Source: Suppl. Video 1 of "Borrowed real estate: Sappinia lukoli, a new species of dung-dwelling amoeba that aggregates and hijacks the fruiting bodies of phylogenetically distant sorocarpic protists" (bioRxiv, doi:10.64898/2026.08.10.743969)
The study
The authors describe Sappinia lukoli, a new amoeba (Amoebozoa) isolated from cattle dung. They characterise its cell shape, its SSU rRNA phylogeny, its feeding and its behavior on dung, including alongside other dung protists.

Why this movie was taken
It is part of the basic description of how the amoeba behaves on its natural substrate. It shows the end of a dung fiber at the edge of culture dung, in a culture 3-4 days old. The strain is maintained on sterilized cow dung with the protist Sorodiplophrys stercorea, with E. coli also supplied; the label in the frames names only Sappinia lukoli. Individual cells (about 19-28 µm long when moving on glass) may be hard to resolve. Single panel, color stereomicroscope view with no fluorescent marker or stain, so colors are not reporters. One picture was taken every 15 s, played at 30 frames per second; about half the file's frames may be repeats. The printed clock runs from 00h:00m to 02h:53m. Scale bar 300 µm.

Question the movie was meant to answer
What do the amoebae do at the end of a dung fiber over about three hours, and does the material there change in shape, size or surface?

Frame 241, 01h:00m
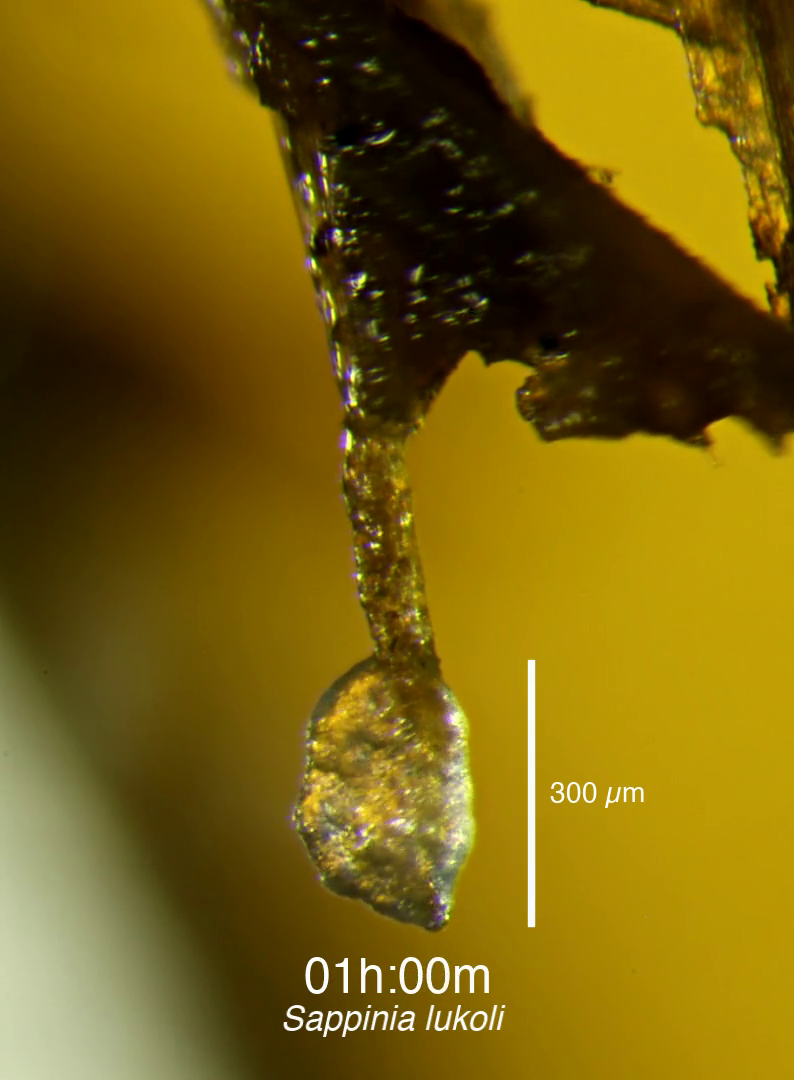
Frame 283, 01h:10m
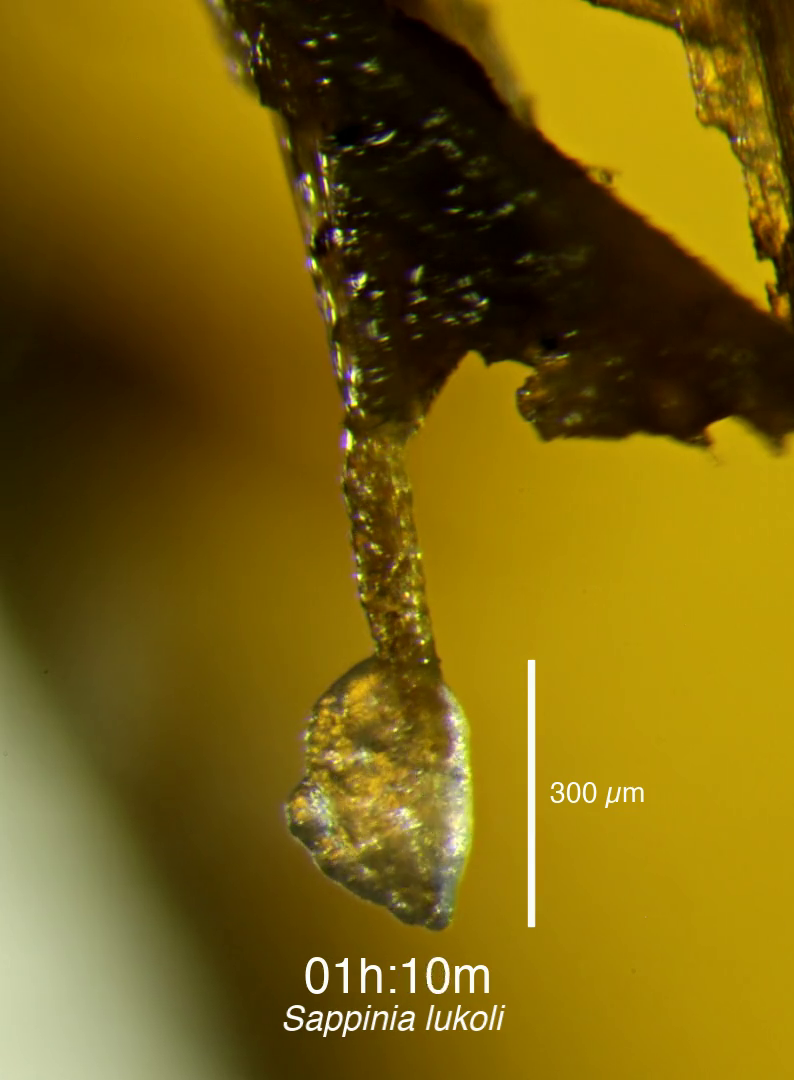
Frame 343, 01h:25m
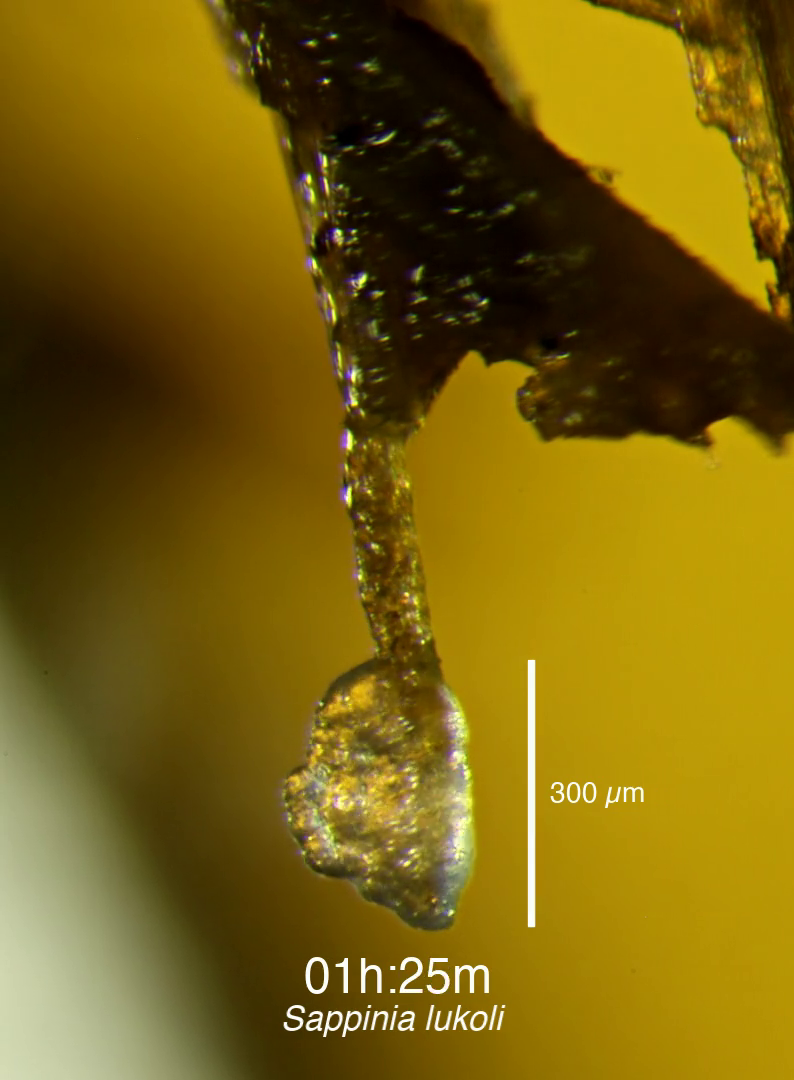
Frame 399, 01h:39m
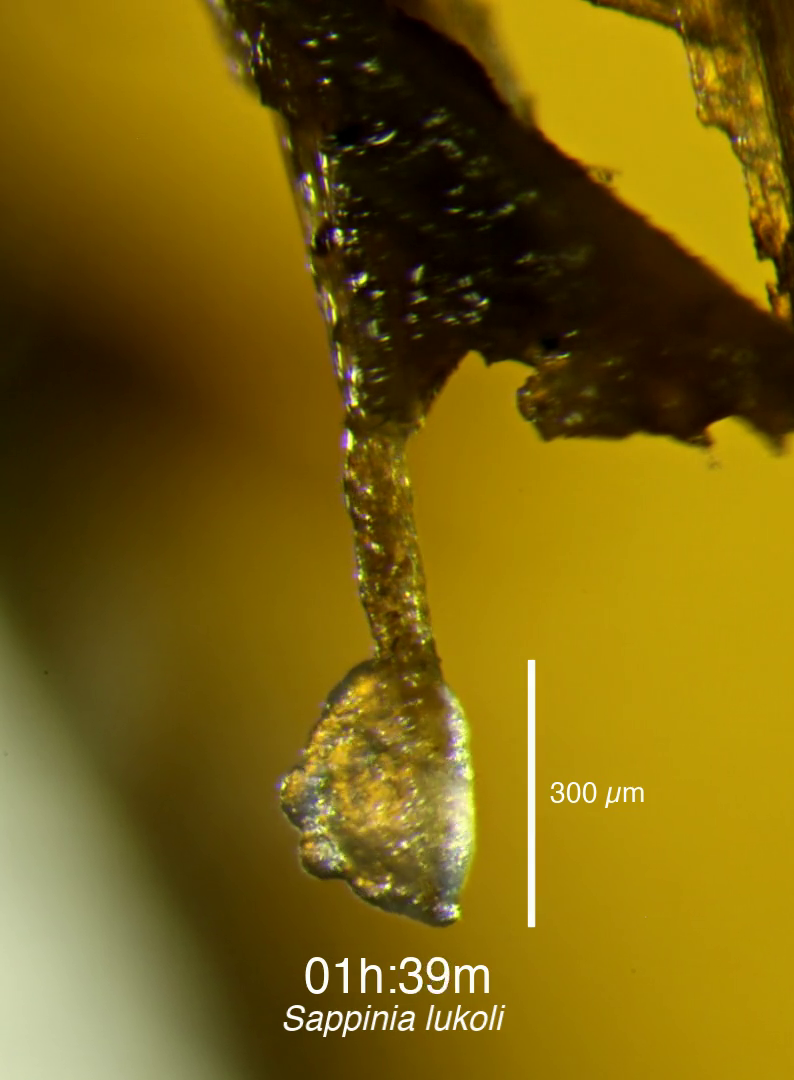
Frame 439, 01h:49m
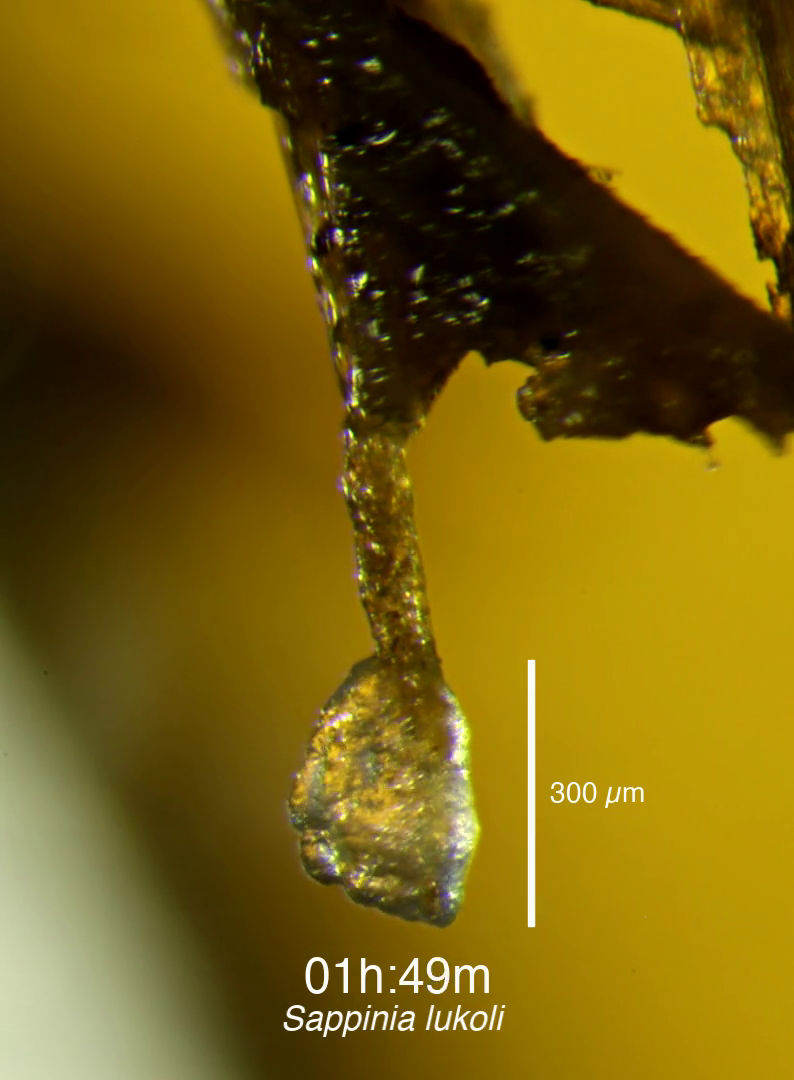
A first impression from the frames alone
A multicellular-sized knob buds from the aggregate, broadens, splits into two and is reabsorbed within about an hour. Seen: a small corner (00h:54m-01h:04m) becomes a rounded knob (01h:09m), a broad lobe (01h:25m) and two knobs with a cleft (01h:39m). Both are absorbed by about 02h:01m, while the length and attachment of the mass stay constant. Each knob is about 50-70 µm across in my notes, larger than one 19-28 µm cell. Established: surface tension in a passive viscous body merges bumps and does not create or split them. Inference: groups of amoebae act as temporary cohesive subclusters in a fluid-like aggregate that does not go on to form a fruiting body. If so, massing here is a reversible, dynamic state and not a developmental programme with fixed stages. Slime, drying or buried particles remain possible because no cell is resolved.

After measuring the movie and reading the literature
Amoeba heap pushes out and loses a lobe
In one filmed heap of dung amoebae at the end of a plant fiber, the free side pushed out a lobe about six cells wide, creased into two knobs and smoothed over again within two hours, while most of its surface pattern kept changing.

On a dung fiber, Sappinia lukoli gathers into a heap about 300 µm long. The first reader saw a knob grow from its free side, widen, split and vanish within an hour. The event is real, but its end was misjudged, and it is one lobe in one heap. No killed-cell, inhibitor or humidity control exists and no cell is resolved, so its cause is untested.

The camera is steady and the sampled frames are not repeats. From about 55 min the free edge bulges, reaching 28 µm beyond its former line at 95 min; the fiber-side edge makes no such bulge and the length of the heap is constant. The first knob is 85 µm across and 24 µm high. It becomes a 150 µm lobe and by 01h:39m two knobs, 90 and 77 µm across, several times the 19-28 µm cell in width but about one cell length in height. The cleft is shallow, about 10 µm, and earlier notches nearly match it. I accept the split because a surface crease appears with it and both last. At 02h:01m both knobs remain. The lower fades at about 02h:10m; the upper sharpens again near 02h:20m; the bulge is gone by about 02h:45m.

The surface texture of the heap falls to a correlation of 0.27 in five minutes, while the wet dung stays at 0.98. The two knobs differ. The upper loses its pattern in five minutes; the lower keeps part of it for twenty. One therefore suggests cells passing through a standing shape, the other a group staying together, and knob shading could mimic the second. The best inference is an active mass of crawling amoebae whose outline is remade (about 75%). Against it, averaged flow is weak and shows no stream into the lobe. A fold turning into view probably contributes, especially in the last half hour when the flank shears inward and the silhouette shrinks; drying may add to that. A buried object or a hijacked Sorodiplophrys fruiting body is less likely but not excluded. The lobe reverses; the heap does not, so nothing here excludes a developmental programme.

The source paper reports aggregation, packing and stickiness and shows a lobed heap in Fig. 3A and packed cells in Fig. 3D, but I found no account of movement. Its other movie has no heap. Collectives that divide and fuse without fruiting are known in Fonticula. What may be new is that a Sappinia heap, cited from older work as dormant cells, is visibly changing. Sparse labelling, killed-cell and humidity controls would decide.

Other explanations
1. A 3D fold or tilt passing through profile (about 35% as a contributor, 10-12% as the whole cause). For: silhouette only; coherent inward shear of the free flank and a flat grey face at 150-173 min. Against: frames 365-395 show a new crease with two rounded faces; fiber side and stalk do not rotate.
2. Drying, or liquid moving in slime (10% as main cause, probable late contributor). For: silhouette falls from about 49,600 µm² (100 min) to 45,400 (170 min); aggregates appear more in drying conditions. Against: silhouette gains about 3% from 50 to 100 min while the lobe grows; the tip regrows at 140 min.
3. Buried particle, mite, nematode or other protist (5-8%). For: upper knob's shape outlasts its texture; lower knob's texture partly persists. Against: no body seen; lobe spreads to 150 µm and divides.
4. The heap is, or contains, a Sorodiplophrys sorus hijacked by S. lukoli (about 10%). For: strain kept with S. stercorea. Against: hijacked sori in Fig. 3F-G are rounded and yellow; this is a translucent irregular mass like Fig. 3A-B.
5. Imaging artefact (<2%): drift, brightness and repeats checked.

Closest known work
Nearest opened: PMC9097593 (passages), Fonticula alba: motile collectives form branches that fuse and separate, distinct from fruiting. Same: an amoeba collective that divides and merges without fruiting. Differs: cells resolved, directed invasion of bacteria on agar, unrelated lineage. Left as new: one Sappinia heap on a fiber tip doing a slower, undirected version, cells unresolved.
PMC3783435 (opened, passages), Dictyostelium dhkD mutant: whole mounds crawl. Same: actively moving mass. Differs: mutant, whole-mound migration, within development.
PMC13366479 (opened, passages), Ministeria aggregates: stable aggregation outside fruiting, cell fusion filmed at edges; no lobing in the passages read.
Older Sappinia accounts, known only as cited by the source paper: 'heaps' of dormant cells, 'pseudoplasmodium'. Originals not read, so motion described there cannot be excluded. Two Sappinia searches gave nothing on heap movement.

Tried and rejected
First segmentation used the blue channel and gave a false spike in the free edge; replaced by a gradient mask checked by overlay. First texture script ran out of memory; rerun on crops. Cell size from Suppl. Video 2 rejected: outline includes halo and shadow; the paper's 18.8-28.2 µm on glass is used, and cells on agar look larger. Cell speed is by centroid, 12 µm/min net; 21 frame-to-frame is inflated by outline jitter. Optical flow found no steady rotation or stream into the lobe before the late flank shear. Cleft depth alone rejected as proof of splitting because baseline reaches 9.7 µm. The claim that knob form outlasts cells in general was rejected after the lower knob's own null was run: its texture stays above null at 20 min.

